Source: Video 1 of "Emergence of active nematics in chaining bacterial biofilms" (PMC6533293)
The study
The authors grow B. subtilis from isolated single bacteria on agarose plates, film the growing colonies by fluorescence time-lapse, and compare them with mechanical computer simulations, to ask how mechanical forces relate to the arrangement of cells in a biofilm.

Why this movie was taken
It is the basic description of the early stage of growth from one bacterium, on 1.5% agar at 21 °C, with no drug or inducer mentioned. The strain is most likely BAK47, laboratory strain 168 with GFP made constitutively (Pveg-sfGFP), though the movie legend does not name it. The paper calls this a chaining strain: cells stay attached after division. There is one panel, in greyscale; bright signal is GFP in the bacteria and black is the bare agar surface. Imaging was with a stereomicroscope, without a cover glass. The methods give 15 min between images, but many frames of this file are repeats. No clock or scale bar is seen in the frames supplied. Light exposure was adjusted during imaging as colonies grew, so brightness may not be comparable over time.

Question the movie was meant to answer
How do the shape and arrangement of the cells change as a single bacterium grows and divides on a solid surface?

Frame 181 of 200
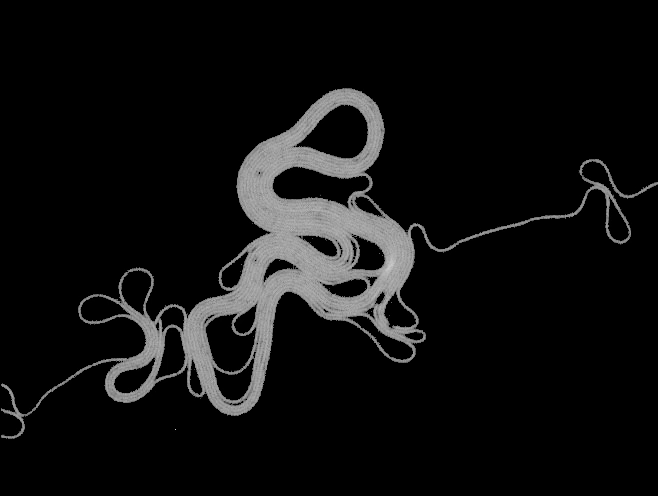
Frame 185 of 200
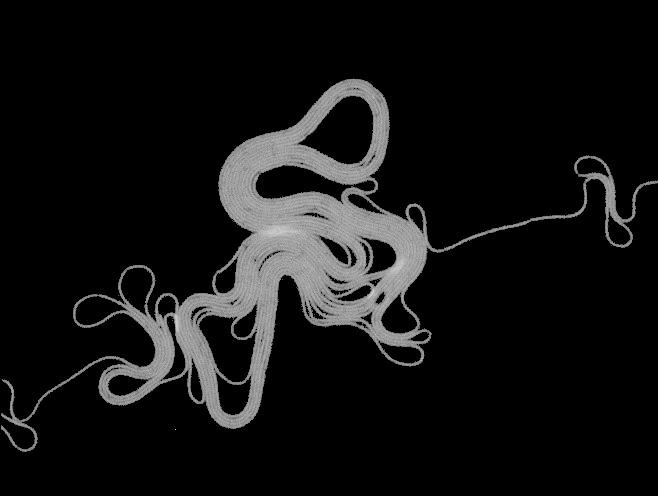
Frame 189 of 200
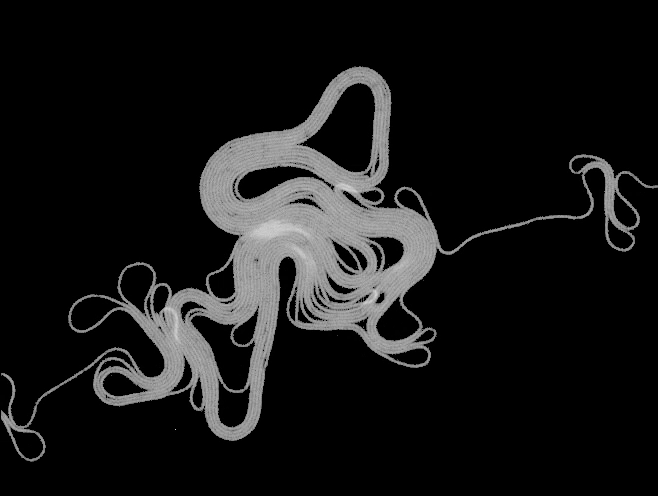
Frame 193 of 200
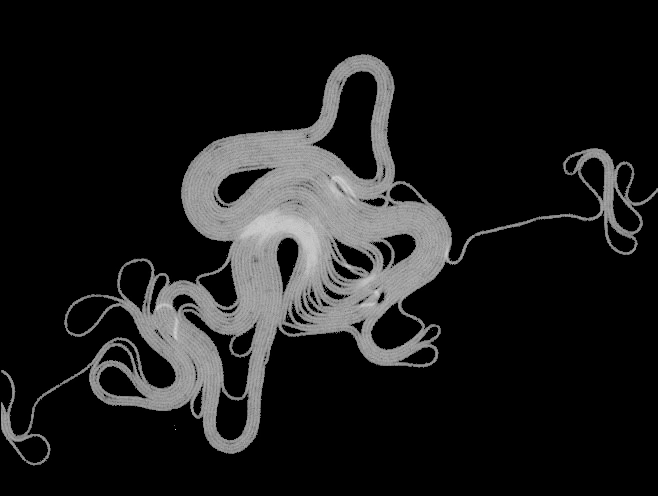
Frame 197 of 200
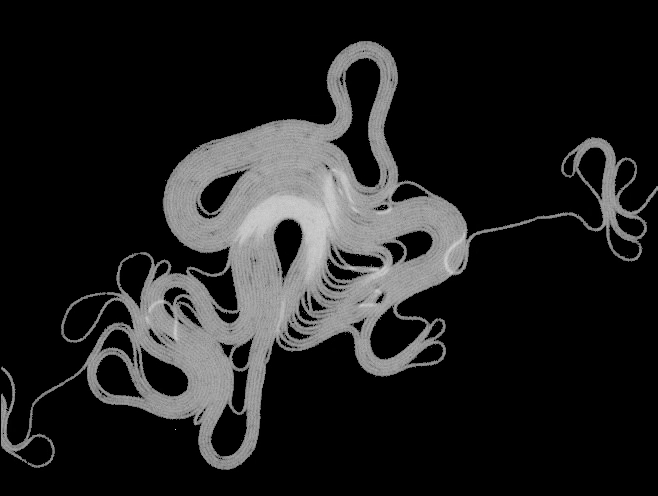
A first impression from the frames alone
Advancing bundles pass across single-chain loops that stay in place. Seen: both loops first lie on bare agar or at a bundle's edge, then appear as bright single-chain lines crossing other strands (from 189 and at 197), while the surrounding bundle edges have moved. A bundle could have pushed or incorporated the loop in-plane, as earlier contacts did. Inference: these loops were held to the agar strongly enough for the bundle to ride over them, or the loops themselves were lifted. Two crossings on opposite sides of the colony suggest a repeatable route to layering that begins with individual trapped chains.

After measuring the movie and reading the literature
Bacterial bundles close over partly stationary single loops
In one young bacterial colony made of a folded chain, thick bundles came to overlap two thin single-chain loops, and one side of each loop hardly shifted sideways while the rest of the loop moved or grew.

What is missing comes first. This movie is a flat projection: it cannot show which strand is on top, and nothing in it changes adhesion. Whether the agar held the loops is therefore untested, and the finding rests on two loops in one colony.

A chaining Bacillus subtilis colony begins as one long thread. As it grows it folds, the folds pack into bundles, and minor hairpins remain outside. The reader proposed that bundles then passed across two such hairpins, which stayed in place.

In 2 of 2 loops a strand first on bare agar becomes a bright line crossing other strands. Its display level matches the broad bright central area, so two layers is the natural reading. In 2 of 2 loops one limb is nearly fixed sideways. In 0 of 2 is the whole loop fixed: the left arch shifts and the hook tip grows. The images are not drifting, and only four distinct images span the event.

The right hook is the stronger case for a moving bundle: the limb shifts 2 pixels or less while both edges of the bend move 15-18 pixels. It is also a single image pair. The left limb is fixed in four images, but had moved with the right bundle's edge just before, and the crossing there is two bundles closing a gap. Sliding along the strand's own axis cannot be seen.

Measurements against a general rule: only 3 of 5 thin bright loci have a nearly fixed segment; one moved and one was ambiguous. The earliest bright patch travelled with its bend and disappeared. The same bundle pushed the hook's arm in-plane before overlapping it.

Grip on the agar under the bundle is my leading inference at about 45%. A loop lifted and held by its ends, or a bundle lifted by general compression, would also fit; the broad bright area grew strongly at the same time.

The paper explains lifting by stress at -1/2 defects and uses friction and adhesion for buckling. Its Fig. 3a seems to print a similar hairpin overlap from this colony without comment. Supplementary Fig. 8 was not viewed. The other movies cannot resolve single strands. The opened related papers gave no such crossing in the passages read.

What is left as new is small: a measured, nearly fixed limb during overlap. Two-colour z-stacks before and after contact, with agar stiffness or adhesion varied, would decide the mechanism.

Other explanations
1. Loop lifted onto the bundle and held by its two ends (about 30%). For: the loops are compressed, and the hook is continuous with the bundle's outer layer and the long arm. Against: limb shift of 2 px or less at the hook while the bend moved 15-18 px.

2. Bundles lifted by general compression, with no role for loop grip (about 20%). For: the left case is two bundles colliding, and the broad bright area grew from 217 to 3357 px over 185-197. Against: the hook is at the colony's free outer edge.

3. Twist or supercoil, or a coplanar strand that is brighter (about 5%). Against: normal brightness on bare agar. Movie 4 has a persistently bright strand, but it moves and turns with the flow. The paper does not exclude twisting.

4. Display, repeated-frame or drift artefact (under 3%): checks.

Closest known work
Nearest opened: PMC6533293 (source). Same system: growth stress lifts strands at -1/2 defects, and overlaps are visible in Fig. 3a. Left as new: tracking that one limb of a single-strand hairpin stays nearly fixed while a bundle comes to overlap it (2 loops, one colony).
PMC4403855 (opened by passages): B. subtilis bundles one cell layer thick form pushing loops, surfactant proposed to cut friction; model forbids overlap; no crossing in the passages.
PMC5660684 (opened by passages): early chains in Y-shaped colonies; no chain layering in the passages.
Not opened, abstract openings only: PMC4208374 (E. coli planar-to-bulk transition by mechanical force), PMC5856753 (polar adhesion in E. coli and P. aeruginosa), PMC3498271 (2D to 3D colony growth); all different in that cells are not in long chains.
Seven searches found no report of this crossing; the search covers only open titles and abstracts.

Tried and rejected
Repeated frames counted as persistence: only 4 distinct images used. Drift: rejected. Whole loops fixed: rejected, 0 of 2. All overlaps fixed: rejected; the lower small strand moved (3,3), then gave (-9,-14, ambiguous) and (1,-2); the upper hairpin gave (-7,-7) and (-14,14), ambiguous; the bend patch moved (8,1) per image. Layering starting first at trapped loops: rejected, since the first bright patch (177) lies inside a bend, travels and is gone by 189. My first report quoted the left bundle motion as 184 to 155 at row 350; that mixed the edges of two bundles and is withdrawn. Repeats in Movies 2-4: not resolvable. Stacking order from brightness: not possible in a widefield projection.

